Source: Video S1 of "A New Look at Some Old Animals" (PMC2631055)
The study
The article is a commentary on the position of placozoans near the root of the animal tree; it reports no experiment of its own. It introduces Trichoplax adhaerens, a tiny, free-living marine animal shaped like a thin, often irregular plate of cells. It has four somatic cell types, arranged with a functional upper and lower surface layer. Both sides carry flagella, more densely on the lower side, and the animal moves by means of them.

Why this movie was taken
It shows readers a living animal. One Trichoplax individual, roughly 2–3 mm in diameter, is filmed. No treatment, genetic change or fluorescent marker is mentioned. The view is a single greyscale panel, with bright objects on a dark background; the imaging method is not stated. A second, much smaller object is also in view, and the paper does not say what it is. There is no printed clock or scale bar, and the frame interval and playback speed are not given. The file has 499 frames, about 304 of them distinct.

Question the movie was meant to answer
What does a living Trichoplax individual do over the recording, in shape, position and movement, if anything changes?

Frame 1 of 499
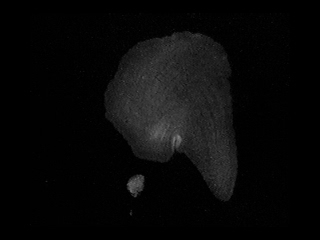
The animal is a single *Trichoplax adhaerens*, a flat plate of cells with no mouth, gut, nerves or muscles. From other work, a thin upper epithelium and a thicker lower one enclose a layer of branched fiber cells. The lower epithelium bears the denser flagella, which beat against the substrate so the animal glides; its gland cells include mucus secretors that help it adhere and glide, and its lipophil cells secrete the enzymes that digest food beneath the body (PMC6737977). Upper epithelial cells can also contract and relax, and with no fixed body axis in the plane of the plate, the outline can be remodelled freely. The movie follows one untreated individual to see how its shape and position change.

At this moment the plate is spread but strongly asymmetric: a broad, rounded lobe continues into a tapering arm, and a deep notch separates the arm from the rest of the margin. At the notch the tissue looks pinched or folded, since paired bright ridges surround a narrow cleft. In this unlabelled view brightness probably reflects thicker or overlapping tissue scattering more light. Faint streaks near the notch and along the arm may be wrinkles from uneven tension in the sheet. One frame cannot show whether the arm is extending or trailing. The small separate body nearby could be a detached fragment, another small animal or debris.

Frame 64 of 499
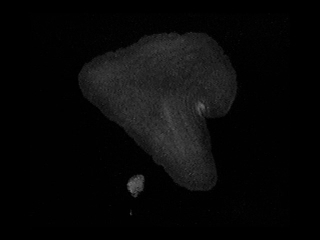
The animal turns counterclockwise by roughly 50° while reshaping its arms, and its middle drifts only about a tenth of its width. The original arm retracts into a short, rounded lobe as it swings, while the tissue across the notch lengthens into a new arm. The persistent notch lets us tell these two arms apart, and it moves round the plate with them. The lower cilia are probably driving the two halves of the plate in different directions rather than along one heading. The opposite shoulder then pushes outward, leaving a roughly triangular outline with no fixed front.

As the new arm forms and narrows, a bright ridge flanked by parallel lines lengthens along it and turns with it, then largely fades as the plate broadens. This reversibility supports wrinkling over permanent thickening: the sheet probably buckles under sideways compression and flattens when the load is released. Regional differences in ciliary traction could produce that load, as could contraction of epithelial or fiber cells; the frames cannot separate them.

The advancing margin appears to touch the small body, then moves clear without carrying it off. That body keeps its place and shape, making an actively gliding second animal less likely than debris or an inert fragment.

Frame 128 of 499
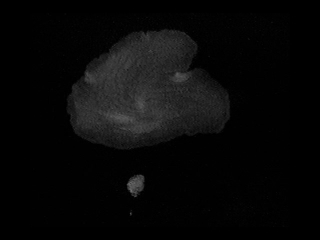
The animal keeps turning counterclockwise, by about 50°, while drawing in its arm and drifting slowly toward the side of its opposite corner, by roughly a seventh of its width. The notch, both neighbouring lobes, the opposite corner and small puckers along the far margin all shift counterclockwise. The stationary small body rules out camera motion. The lower cilia probably push in different directions across the plate, producing a net torque with only a weak shared heading; in other work, *Trichoplax* alternates between ordered rotation, directed locomotion and disordered movement (PMC10089153).

The arm shortens and broadens as it swings. Its shoulder bulges beside the notch, narrowing the opening and leaving a bright patch where tissue is probably folded or overlapping. Marginal puckers form early; later, as the lower flank rounds out, bright curved folds appear inside it, roughly parallel to the edge. Creases arising at new sites as the arm shortens fit the earlier buckling idea: tissue gathered in faster than it can spread is compressed. Ciliary crowding and cell contraction both remain possible causes.

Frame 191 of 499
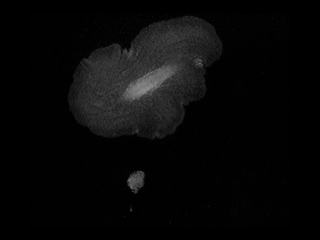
The animal keeps turning counterclockwise and starts gathering tissue at its centre. The arm swings upward and broadens into a rounded lobe, the notch passes to the opposite shoulder, and the puckered margin slides round beneath the body. Continued rotation fits ciliary pushes that circulate around the plate rather than share one heading.

A faint patch near the pivot turns with the tissue, then lengthens into a bright, sharp-edged spindle, brightening most after the flank folds have faded. Probably the sheet is lifting into a ridge or doubling over itself here, as opposite sides moving in different directions squeeze the middle. Local contraction could do the same. Feeding animals are known to form deep folds in the lower surface (PMC4558020), but no food is visible.

The margin responds too: the old notch becomes shallower, leaving fine radiating puckers, while a new cleft with a small bright fold forms on the arm's other side. The indentations are therefore temporary, not fixed anatomy.

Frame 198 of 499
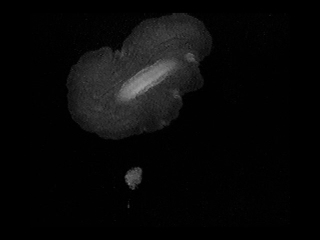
The animal keeps turning counterclockwise, but its margin turns further than its central spindle, which swings only about 3° while lengthening by about a fifth and growing wider and brighter. The shallow notch and the puckers on the opposite margin travel round the plate. The small body and its neighbouring speck shift together, so that part of the motion is only the view moving.

Measured against them, tissue on the two sides of the spindle slides in opposite directions along its length. The flank bearing the puckers also moves toward the spindle and narrows as the fold grows, while the tissue on the other side moves almost purely along it. The plate is therefore both shearing and being drawn in from one side, probably because its lower cilia push differently on the two flanks. This keeps the earlier squeeze in play, now mainly one-sided. The spindle gains a dimmer border along its long sides, as a raised or overlapping fold might; local contraction remains possible.

At the margin, the indentation between the two lobes beside the cleft sharpens and gains a small bright fold, suggesting that tissue is still being gathered there.

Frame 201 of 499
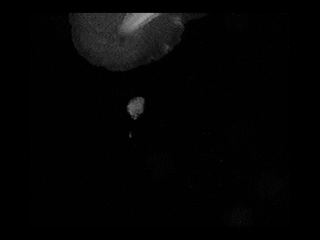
The animal keeps turning slowly counterclockwise but does not glide away. Its apparent leap is the view being moved, because the small body and its speck jump by the same amount and in the same direction, in a single step.

Measured against that body, the puckers and the shallow dent on the visible margin creep further counterclockwise. The lower cilia are therefore probably still driving the rim around, while the rounded flank edges only slightly toward the small body.

The visible end of the central spindle stays bright and shows no clear change in angle while the rim moves past it. This fits the earlier shear interpretation: the fold persists while the margin slips around it, so it is not a brief flash of contraction. Sustained contraction could also hold it up. The upper lobe, the shallow notch and the spindle's far end are now out of view, so whether the opposite flank still slides the other way cannot be checked.

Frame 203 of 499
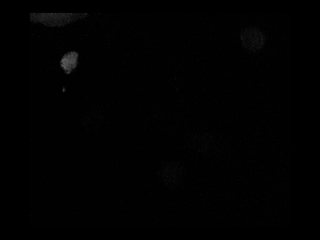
The animal does not visibly change. Its apparent retreat is another single-step move of the view, because the small body and its speck jump by almost exactly the same amount and in the same direction. Measured against that body, the edge of the rounded flank keeps essentially the same gap and position, so the plate has neither glided away nor pulled in this margin.

Only this sliver of the flank remains in view. Whether the lower cilia still turn the rim, or the central fold still stands, cannot be judged here, since the puckers and the spindle are out of view.

Several faint, rounded, blurred patches shift along with the small body, so they are probably stationary objects in the dish, perhaps out of focus. Nothing shows whether they are food, other animals or debris, and the small body's unchanged outline still favours something inert.

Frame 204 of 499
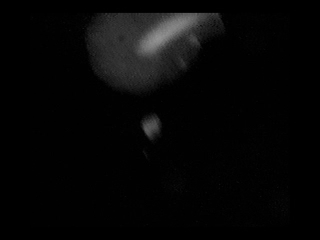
The animal does not visibly change. The view has swung back over it, bringing the small body and its speck along, so its apparent return is not gliding. The rounded flank keeps nearly the same place beside the small body, and the slightly narrower gap is within the motion smear that has drawn the speck into a streak.

With more of the plate back in view, the central fold still stands, bright against the thinner-looking tissue around it, and two puckers remain on the neighbouring margin. Both features therefore outlasted their brief absence from view, which fits tissue held folded by a continuing load better than a momentary twitch. Opposing ciliary traction or sustained contraction could supply that load, and this step does not separate them. The softened fold and elongated puckers should not be read as the sheet relaxing or stretching, because the smear affects them too. It also hides any small further turn of the rim.

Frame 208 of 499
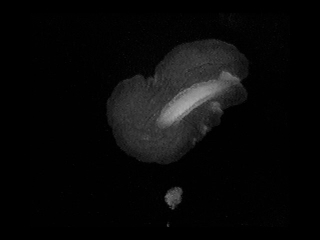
The animal keeps turning and folding while the view moves back over the whole plate. Measured against the small body, the rounded flank stays near the same place, but its tissue turns about 3° counterclockwise with each new picture, at almost the pace seen before the view moved. The lower cilia are therefore probably still driving the rim.

The sharper view shows that the fold has not only persisted but grown. It is about a fifth longer than when last seen whole, and brighter. It now runs from the plate's middle almost to the small bright fold at the cleft, which has also enlarged. Meanwhile the flat strip between the fold and the puckered margin has lost roughly a third of its width, so tissue on that side is probably being drawn in. A dimmer, finely scalloped border edges both long sides and fits a raised or doubled sheet better than tissue merely packed denser in place. Faint curved lines follow its flanks and bend round its inner end, as wrinkles in a sheared sheet might. They are consistent with opposing ciliary traction, but do not rule out contraction. The notch also keeps its radiating puckers, so compression probably remains there too.

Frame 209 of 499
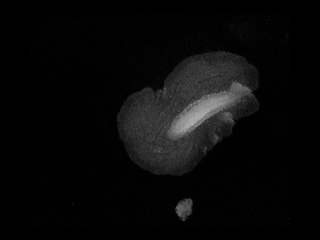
The animal keeps turning slowly under another shift of the view. The large move of its outline is not gliding, because the small body moves by nearly the same distance in the same direction. Measured against that body, the plate as a whole turns about 2° counterclockwise and its rounded flank slightly more, the same pace as in the neighbouring pictures. The lower cilia are therefore probably still working as before.

The central fold keeps its angle and scalloped border, lengthens very slightly, and still runs out to the small bright fold at the cleft. The fine curved line in the upper lobe and the radiating puckers at the notch also persist. The sheet therefore shows no sign of relaxing, which fits a load that is still being held, whether by opposing ciliary traction or by sustained contraction. A step this short cannot tell the two apart.

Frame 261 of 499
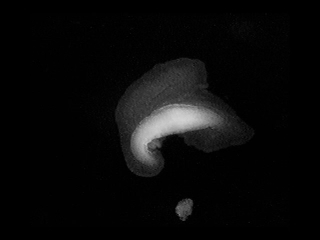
The animal is bending into a crescent and gathering more of itself into the central fold. The small body stays put, so this is real reshaping. The fold first arches, then grows into the lower lobe and, especially late on, widens and brightens as the flat tissue on its concave side shrinks. That exchange suggests flat sheet is being drawn up or doubled into the fold.

The two margins respond oppositely. On the convex side, the old notch opens out and its puckers vanish, as expected if that rim is being stretched. On the concave side, puckers gather into a curled fold that is pulled against the central one, and a deep bay opens until the fold lies at the body's edge.

Simple turning no longer describes the motion: the upper lobe slides counterclockwise while the tapering corner swings the other way, pulling the cleft open. One-sided shortening makes contraction along the concave side plausible, but lower cilia driving the lobes in different directions could also bend the sheet.

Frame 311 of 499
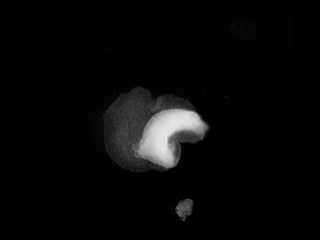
The animal is folding itself up and loses much of its spread area while the small body stays put. The tapering corner withdraws first and fastest, shortening into a rounded flap that the bright fold then overtakes. Meanwhile the fold widens and brightens until its ends reach the body's edge. This exchange supports sheet being lifted or doubled into the fold rather than tissue being lost. The blurred tip at the former corner may be raised off the substrate.

The bay nearly closes as its two sides meet, then reopens between angular ends with dim tissue lining it. On the convex side, the stretch of rim where the old notch opened out stays smooth, but the cleft between the flat upper lobe and the shrinking corner deepens and gains a small fold as it shifts counterclockwise, as expected if tissue there is now being compressed. Another pucker appears beside the fold's lower end.

Shrinkage from several sides makes coordinated contraction more plausible; upper epithelial cells are known to be contractile in *Trichoplax* (PMC6737977). Inward ciliary traction could still contribute, and the flat lobe's continued turning suggests that cilia there are still pushing.

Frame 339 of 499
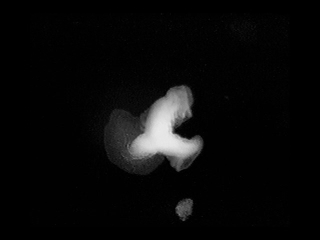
The animal keeps gathering flat sheet into its fold, which branches into three arms. The pucker beside the fold's lower end seeds the new arm: it thickens and pushes into the flat lobe, ringed by fine curved wrinkles, while that lobe shrinks. Meanwhile the fold covers most of the small flap beside the notch, leaving a narrow remnant. Creases at the new arm's front suggest that sheet buckles just before being drawn in. A three-way fold fits shortening in several directions better than squeezing along one axis, which favours widespread contraction.

On the other side, the dim tissue lining the bay withdraws and the arm ends nearly meet around a gap, then part quickly as the upper arm swings counterclockwise. The lower arm swings the same way, but less far. The arms end in dimmer, pleated flaps, so some sheet there is still thin or perhaps re-spreading. Lower cilia on these flaps could be pulling the arms apart, although uneven contraction could also swing them.

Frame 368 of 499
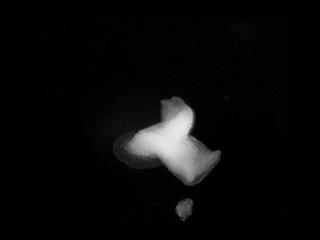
The animal is now folding on one side while starting to spread on another, so it is no longer simply gathering itself up. The flat lobe keeps shrinking steadily to a narrow rim around its arm, with wrinkles persisting at the fold's front, and the remnant flap by the notch disappears under the fold. Sheet is probably still being drawn in there.

The lower arm first covers most of its own thin flap, then quickly broadens into a squared lobe whose far part dims. Thickened tissue is probably thinning or unfolding as local contraction eases or lower cilia pull it outward; a raised fold tipping over could look similar.

The upper arm lengthens slightly, then shortens. Its thin flap swings counterclockwise round the tip from one flank to the other, leaving a sharp bright edge behind. Continued ciliary pushing could carry it, as could a rolling fold. These opposite local responses argue against one uniform, whole-body contraction.

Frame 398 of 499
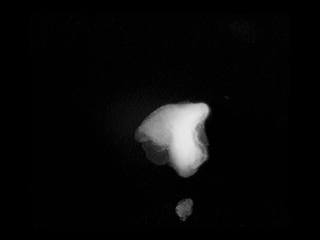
The animal is compacting again, the spreading on its lower arm proves brief, and late on the whole body begins to draw away from the small body. The lower arm's far side first thins into a pleated sheet while its corner pushes almost to the small body. The thin sheet then splits into two flaps, which shrink against a brightening core as the corner withdraws. Unfolding and refolding in one place suggests a changing local balance, perhaps between contraction and outward ciliary pull.

The other arms change at different times. Small scalloped flaps emerge along the far side of the arm in the flat lobe, then disappear as that arm broadens and dims into a smooth lobe, probably as its fold loosens or tips over. The upper arm's flap goes late and quickly, leaving the bright bend as a rounded tip.

In the last third of the interval the margin farthest from the small body advances by about a tenth of the body's width as the near corner pulls back, so this is travel as well as shortening, probably with cilia pulling most of the body one way. The bright arms meanwhile shift clockwise, against the earlier turning. Since flaps vanish and folds change shape, this may be shifting folds rather than reversed ciliary rotation. Shrinking thin margins support continued contraction, still locally coordinated rather than uniform.

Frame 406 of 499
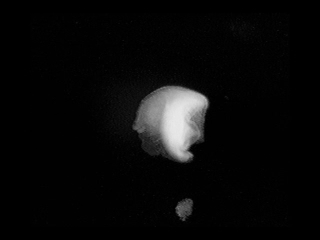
The animal stops compacting and keeps drawing away from the small body while its outline rounds up. The small body and speck keep their places, so the displacement, about a fifth of the plate's width, is real and steady. Since the rear edge recedes as the opposite margin bulges from nearly straight to domed, this is more than one-sided shortening. The lower cilia may be pulling most of the body the same way, although a folded sheet tipping over could carry its outline along too.

The bright tip beside the dome moves far less, so the body deforms as it shifts. The arm nearest the small body curls into a hook, and a notch opens between it and the neighbouring thin flap. That flap broadens around a curved crease as the adjoining core dims, probably because folded tissue is opening out there. Curling beside local re-spreading weakens the idea of continued contraction throughout the margins and again suggests a shifting balance between contraction and ciliary pull.

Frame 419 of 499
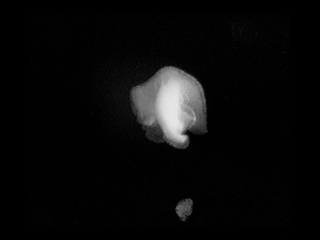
The animal keeps moving away from the small body while its main fold loosens, so it travels and re-spreads at once. The doming margin advances steadily, about a third further than the hooked rear, which stretches the outline along the direction of travel. Pulling by lower cilia near the front would explain this lead, but unfolding tissue could also push that margin forward.

The bright tip beside the dome fades progressively, leaving a narrower central fold and a broad, dimmer flap reaching from the dome to the notch. This exchange supports sheet being released as local contraction eases, although a fold tipping over could look similar. The flap's curved crease sharpens into a thin loop, so some tissue there is still doubled over.

Opposite that flap, the side lobe grows an angular corner, and the margin between it and the dome becomes concave late on. Meanwhile the lobe's small marginal fold moves inward and the thin flap beneath it shrinks, so re-spreading remains local.

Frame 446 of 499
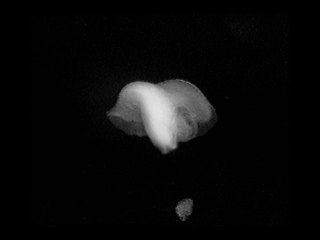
The animal stops travelling and spreads sideways, as its two flanks open like wings on either side of the central fold. The dome stalls almost at once, then falls back by about two-thirds of its last advance. Meanwhile both lateral corners move outward, most strongly on the flank beside the former concave margin, and the body becomes over a third wider. Lower cilia on the two flanks may now be pulling in opposite directions, replacing the shared heading of the previous interval; passive opening of folded sheet could also contribute.

The hook straightens early into a pointed end, and the neighbouring notch fills with pleated tissue while the sharp loop blurs into a rounded, wrinkled lobe. Thin flaps then emerge beneath both flanks, as expected if doubled tissue is slipping apart.

The central fold does not open, however. Its bright core stays thick, reaches the doming margin again and bends over toward one flank, leaving a shallow saddle beside it. The loosening noted earlier was therefore local and temporary; persistent contraction, or opposing traction, may still hold the core together.

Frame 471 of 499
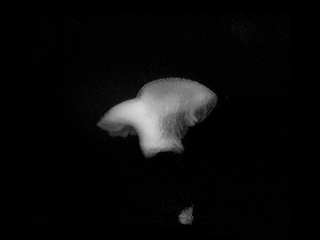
The animal starts opening its central fold along one side while gathering tissue on the opposite flank. The fold's pointed lower end steadily widens into a squared, two-cornered base, and its side facing the broad lobe dims into thinner sheet scored by fine lengthwise lines. This suggests doubled tissue is spreading out, the lines being leftover creases, so the fold's resistance noted earlier was only temporary. Easing contraction or outward ciliary traction could release it.

On the other flank, the bright band grows along a lengthening arm while the thin sheet between arm and fold shrinks, as if tissue were being drawn in there. The wrinkled lobe also shrinks to a small marginal fold.

The saddle, both lateral tips and the fold's original lower tip all shift counterclockwise, so ciliary turning of the rim has probably resumed, although uneven unfolding contributes. A distant fixed speck shows that the view held still; the small body's single jump, with an abruptly straight edge, is probably a recording fault, making it an unreliable landmark here.

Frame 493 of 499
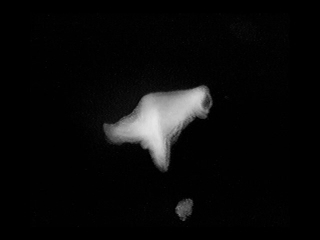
The animal folds up again, so the opening of its central fold proves brief. The squared base loses its second corner, slowly at first and then quickly, as the pleated sheet beside it shrinks to a narrow fringe. The fold becomes a pointed arm that lengthens toward the small body, with a sharp crease along its flank. The sheet is probably being drawn in or doubled over; contraction along the concave margin could do this, as could ciliary pulling.

The broad lobe narrows and brightens while its domed margin sinks and straightens. At its tip, the rim closes round a dark oval, as if the sheet were curling into a cup or tube. The opposite arm instead blunts and dims at its tip while its scalloped flaps merge, so tissue there may be thinning or tipping over.

The lower tip swings counterclockwise, compatible with continued ciliary turning, although the shrinking sheet could also drag it. The small body regains its full outline and earlier place in one step, supporting a recording fault.

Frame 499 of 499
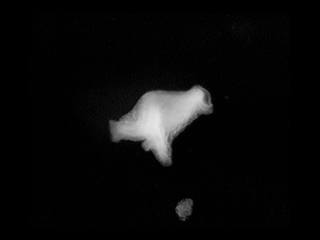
The animal ends the movie still compacting. Its lower arm, which had been lengthening, now retracts steadily from the stationary small body, and the opposite arm draws inward to a narrower, squared tip. The pleated fringe between the lower arm and the broad lobe keeps shrinking, while the small fold in the notch between the arms bulges out as a rounded bud. Sheet is probably being gathered at these margins by local contraction, although inward ciliary pull could do the same.

The lower tip and both corners of the cup-like lobe end shift counterclockwise, compatible with continued ciliary turning. The cup's dark oval narrows to a crescent, so its rim is closing or tipping. Meanwhile the broad lobe's straight margin rises into a shoulder beside a shallow saddle, so the shortening is not uniform.

Over the recording, the animal turns, glides briefly and repeatedly folds and re-spreads without a fixed front. The movie cannot apportion these changes between cilia and contraction.

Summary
*Trichoplax* has no nerves or muscles. In other work, lower-surface cilia pull it over the substrate, and upper epithelial cells and fiber cells are reported to be contractile (PMC6737977). With no printed clock, times are frame numbers.

From the first frame the spread plate turns counterclockwise, by roughly 190° by frame 191, as it withdraws one arm, extends another and drifts slowly. From about frame 191 a bright central fold stands out; its two flanks shear past each other, and the puckered flank is also drawn toward it. During frames 199–209 the view moves, but the animal goes on turning and the fold keeps growing. By frame 261 the body bends into a crescent, and by frames 311–339 flat sheet is drawn into a widening, branching fold while the turning continues. Local spreading and refolding alternate through frame 398. The animal then travels away from the small body (about frames 390–419), widens by frame 446, partly reopens its fold by frame 471, and compacts again to the end.

Cilia probably drive the turning and gliding. Contraction probably contributes to the folding, but ciliary pulling could also compress the sheet.

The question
The movie answers this clearly for visible behaviour and only partly for cause. The individual changes shape throughout, from a broad flat plate (frame 1) to a crescent (frame 261), a rounded, folded body (frame 406) and a compact, three-cornered one (frame 499). It turns mostly counterclockwise from frame 1 to about frame 339, close to 300° in all, and much less afterwards. Measured against the stationary small body, its fastest and clearest travel is brief (about 390–419); earlier it drifts only about a quarter of its width over frames 1–128. The large jumps between frames 199 and 209 are view movements. No part stays in front.

Real speeds cannot be given without a frame interval. Cilia, individual cells and height are not resolved, so ciliary pulling and contraction cannot be separated.

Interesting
1. The projected area falls to about a third by the end, while the small body's constant size rules out a zoom change. The animal's summed brightness does not fall, and rises by about a fifth, so the sheet is probably folding, not losing tissue (fairly confident). Side-view or confocal stacks of membrane-labelled animals would test this. Unfed animals on glass are known to glide, rotate in place, change shape and fold (PMC4558020), so folding need not mean stress; repeats under gentler light and handling would check this.

2. The main fold begins near the pivot of a turning plate whose flanks shear and, on one side, converge (frames 128–209), and a marginal pucker later seeds another arm (frames 311–339). Mechanical buckling may therefore choose where folds start (moderate to low confidence). Tracking beads on the upper surface, imaging cilia and inhibiting myosin could separate shear from contraction.

3. Neighbouring regions fold and spread at the same time (frames 339–398), suggesting local control without neurons (low confidence, since tipping folds could look similar). Calcium imaging with tracking of cell area could show whether contractions are local. In other work an applied peptide, SIFGamide, causes furrows, partial detachment, folding and writhing (PMC5612019), so blocking secreted peptide signals could test how they are coordinated.

